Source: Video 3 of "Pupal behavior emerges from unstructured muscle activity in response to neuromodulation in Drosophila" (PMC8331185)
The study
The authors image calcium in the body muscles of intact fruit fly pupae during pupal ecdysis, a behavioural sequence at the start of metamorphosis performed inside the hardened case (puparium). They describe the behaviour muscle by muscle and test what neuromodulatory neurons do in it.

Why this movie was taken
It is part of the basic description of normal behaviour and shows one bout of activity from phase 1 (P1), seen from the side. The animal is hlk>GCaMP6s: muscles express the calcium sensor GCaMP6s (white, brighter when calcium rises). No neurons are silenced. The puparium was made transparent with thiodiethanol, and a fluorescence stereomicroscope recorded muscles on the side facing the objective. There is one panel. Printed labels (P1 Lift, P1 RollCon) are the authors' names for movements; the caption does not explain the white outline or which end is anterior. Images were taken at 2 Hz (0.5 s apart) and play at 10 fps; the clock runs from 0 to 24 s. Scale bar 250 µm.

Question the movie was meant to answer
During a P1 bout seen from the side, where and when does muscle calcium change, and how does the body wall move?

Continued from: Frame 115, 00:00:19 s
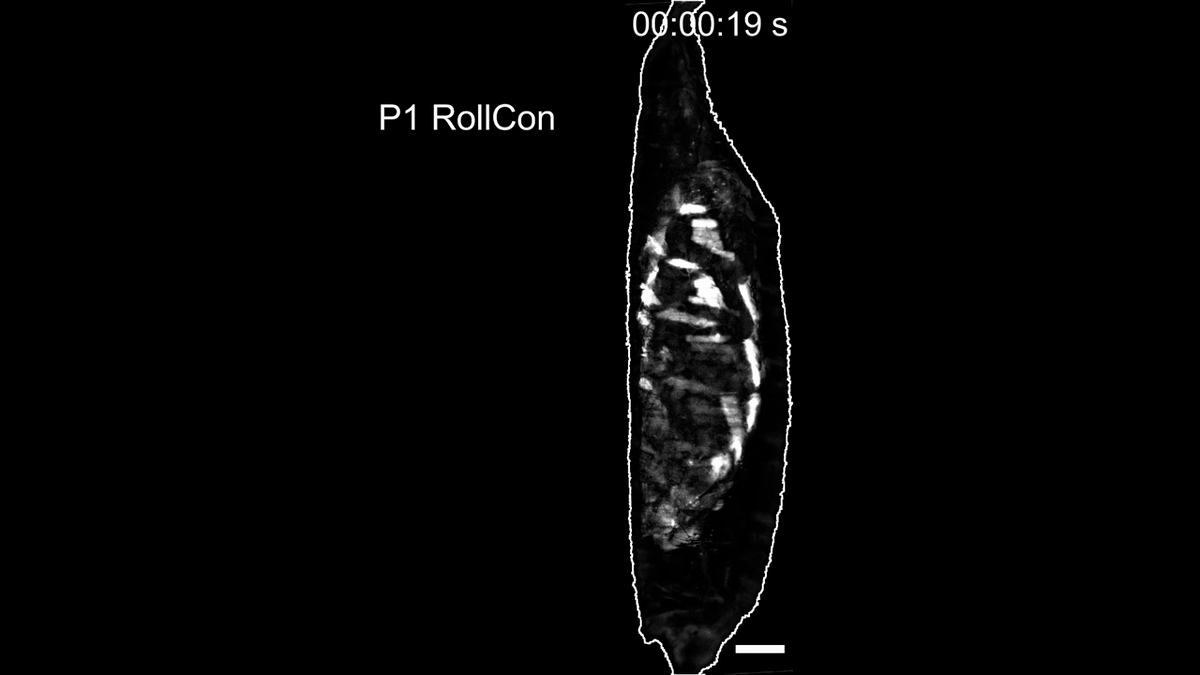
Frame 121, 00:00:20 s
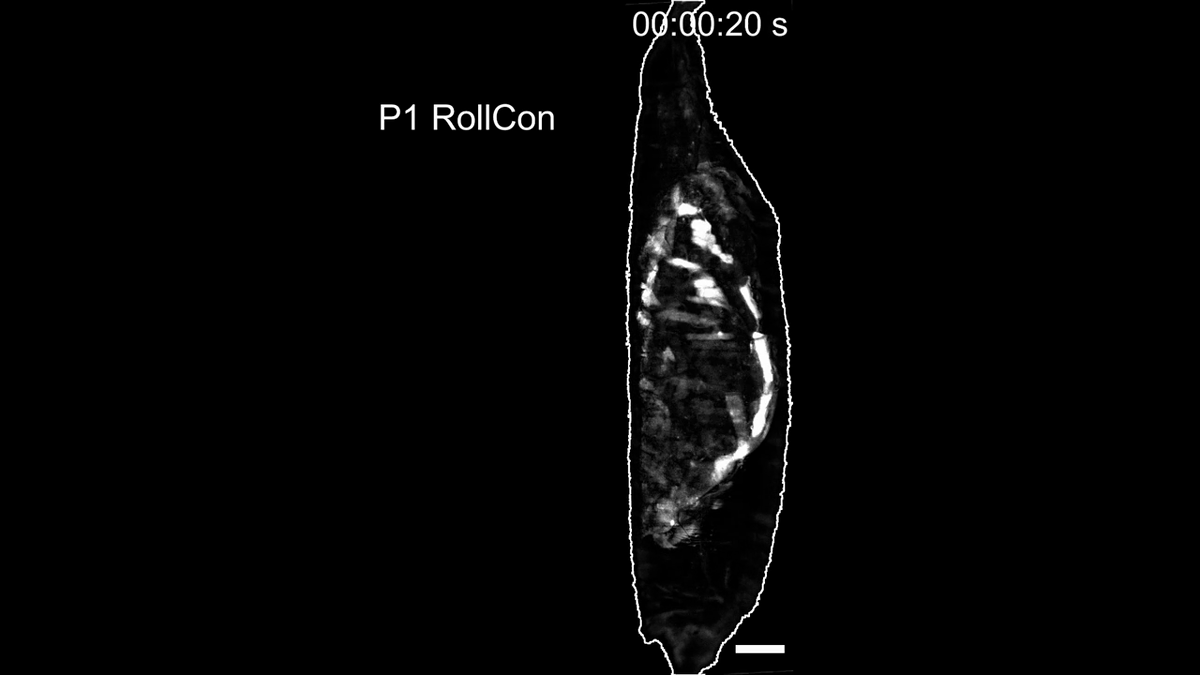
The segments behind the rolling contraction are re-expanding dorsally as its grip tightens at the front. Within about 0.5 s, the mid- and posterior dorsal wall springs roughly 60 µm back toward the case, undoing part of the indentation left by the wave, and then continues outward more slowly. The flank fibres shift much less, which argues against whole-body rotation. The front transverse muscles are probably pushing fluid back into these segments, whose relaxed transverse fibres no longer hold their girth.

The dorsal longitudinal muscles along the re-expanding wall stay near display saturation but lengthen and widen, and the compact posterior mass draws out along the wall. They may be active yet stretched by pressure, or partly turned into view, so high calcium here does not mean visible shortening. The broad longitudinal muscle beside them keeps dimming.

At the front, the most anterior transverse set brightens to near saturation and bunches into a block. In the set behind, the rearmost fibres dim and separate, and the border fibre ahead fades slightly, so shut-off is entering the segment that was still clamped at 19 s.

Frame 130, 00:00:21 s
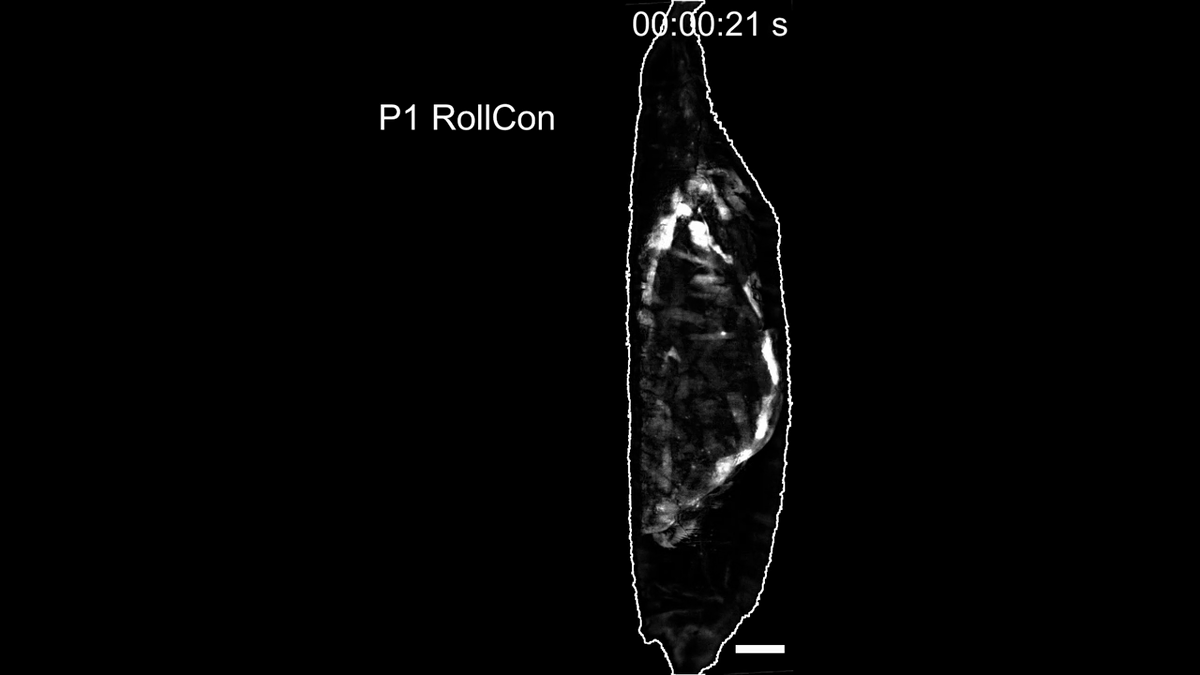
The rolling contraction is ending in the segment that was still clamped at 19 s, while its front presses into the most anterior muscles. In that segment the transverse fibres fall from near saturation to dim, separated stripes over about 1.5 s, the rear ones leading, and the border fibre ahead fades too. The foremost transverse set stays saturated and bunched, so the circumferential grip now rests on about one segment.

Beside that set, a broad ventral muscle climbs to near saturation after its transverse partners, while the ventral muscles one segment behind dim. This extends the transverse-first lag to the ventral side here, although further back the two groups rose together. Fibres near the thorax also brighten, probably through recruitment, though displaced fluid could push tissue into view.

Dorsal longitudinal muscles along the re-expanding wall begin to dim and narrow, and a dark gap opens between two of them. Calcium is probably starting to fall in this late group. The wall itself keeps creeping toward the case, by roughly another 20 to 40 µm, so these segments are still refilling while their muscles relax.

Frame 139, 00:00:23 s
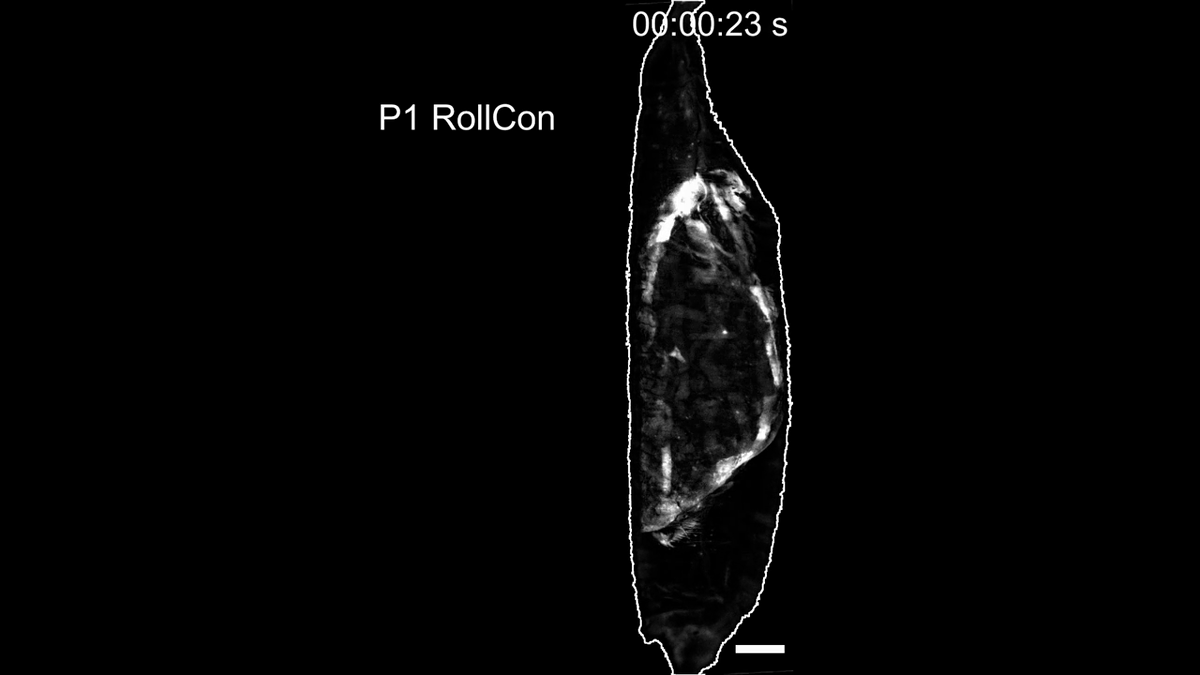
The rolling contraction is running out at the front of the abdomen, its last clamp releasing as activity passes into muscles near the thorax. The foremost transverse set, saturated at 21 s, dims from about 22 s and loosens from a block into separate strands, while the set behind fades almost to background. Ahead of the broad ventral muscle, which stays bright but narrows, tissue at the front brightens into one large saturated mass. Its growth over about 1.5 s favours recruitment, though overlapping fibres or displaced tissue may add to it.

Along the dorsal edge, a more anterior longitudinal fibre brightens and thickens as the fibres behind it dim, so the late longitudinal wave is still moving forward. The mid-dorsal wall has now regained the contour it had before the wave, so the squeezed segments have probably refilled.

At the rear, a straight ventral longitudinal fibre, probably the one active during the Lift, brightens again without obvious shortening. Its motor neuron is probably firing again while the wave finishes, perhaps preparing another Lift, although the dorsal Lift group has not re-brightened.

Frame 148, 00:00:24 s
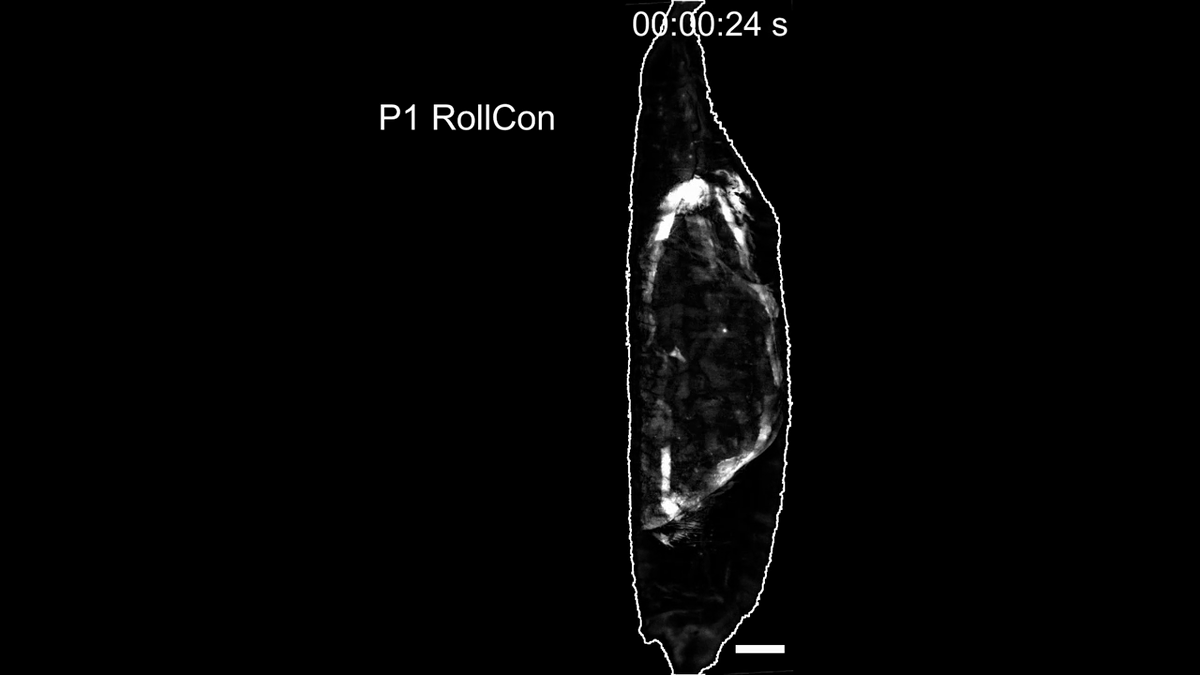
The rolling contraction finishes along the dorsal side, as the late longitudinal wave reaches the muscles beside the thorax. There, a long dorsal fibre rises from moderate to near saturation within about 1 s. The dorsal fibres behind it, still bright at 23 s, dim in the same period. This forward handover supports the earlier reading that longitudinal muscles trail their transverse partners. The foremost transverse strands keep fading, so little circumferential grip remains on the abdomen, while the front mass and the ventral muscle behind it stay saturated.

At the tail, the straight ventral fibre brightens further, joined by a compact spot at its posterior end. A second muscle is therefore probably being recruited, strengthening the case for renewed posterior drive, although neither shortens visibly and the dorsal Lift group changes little. The next Lift, if this is its start, thus overlaps the end of the wave. The mid-dorsal wall holds the contour it had before the wave, so most of the displaced fluid has probably returned to these segments, although the posterior dorsal slope is still drawn in compared with the start of the recording.

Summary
Pupal muscles move the body by pulling on a fluid-filled wall inside a rigid case, so the order of recruitment shapes each movement. During the Lift (0 to about 11 s), calcium rose in posterior dorsal muscles, tail muscles and two neighbouring ventral longitudinal fibres. The posterior dorsal wall drew in by 70 to 80 µm within 3 s, and the tail end moved forward until about 10 s, while the flank stayed dim. From about 12 s, the rolling contraction began on the posterior flank, and the dorsal wall there pulled in by more than 100 µm. Transverse muscles brightened and bunched segment by segment toward the head, reaching the front abdominal set at 18 to 20 s. Dorsal longitudinal muscles followed roughly 1.5 to 3.5 s later, and fibres behind the front dimmed and lengthened. The front of the body rounded out abruptly at 17 s, and the indented mid-dorsal wall sprang back from about 19.5 s, regaining its earlier contour by 23 s. By 24 s, activity had reached muscles beside the thorax, and a posterior ventral fibre was bright again.

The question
The movie answers this clearly for order and place on the visible side, and largely for wall movement in profile. Lift calcium is posterior, dorsal and ventral (0 and 10 s). RollCon calcium travels from tail to head, transverse muscles first (12 to 20 s; clear at 17 s), with dorsal longitudinal muscles trailing (14 to 24 s). The posterior wall and tail are drawn in and forward during the Lift, and the tail slides back by about 17 s. The dorsal indentation starts at the rear at 12 s, moves forward with the transverse wave, and is undone from 19.5 s; the posterior slope had not fully returned at 24 s. The movie cannot show the opposite side or measure force or pressure. The authors' dorsal-view movie shows a Lift with both sides active at the rear and rolling contractions on one side at a time, as earlier work also describes (PMC5720592). Saturation, overlap and tissue motion limit calcium amplitudes, and one animal and one bout cannot show variability.

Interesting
1. Transverse muscles lead dorsal longitudinal ones at both onset and shut-off, and the wall draws in before the longitudinal fibres brighten. In crawling larvae the order is the reverse, with longitudinal muscles first (PMC6572865). Circuits may have been retimed for the pupa, letting girth squeezing precede lengthwise pull. I am fairly confident of the dorsal lag, less so ventrally. Image motor neurons and muscles together, then silence candidate premotor inhibitory neurons.

2. Bouts may overlap. The anterior patch that faded over the first 3 s was probably the end of an earlier wave, perhaps on the far side, since waves alternate. The ventral fibre bright again at 24 s may start the next Lift: another Lift in the authors' side-view movies begins with this fibre and the front mass already bright, and the dorsal group follows. My confidence is fairly high; continuous recordings over several bouts would test whether its onset predicts the next Lift.

3. Dorsal longitudinal fibres lengthened while bright at 20 s. They may brake re-expansion under fluid pressure, although turning into view or slow sensor decay could mimic this. My confidence is low. Use ratiometric calcium imaging with 3D length tracking, and puncture the wall to lower pressure.

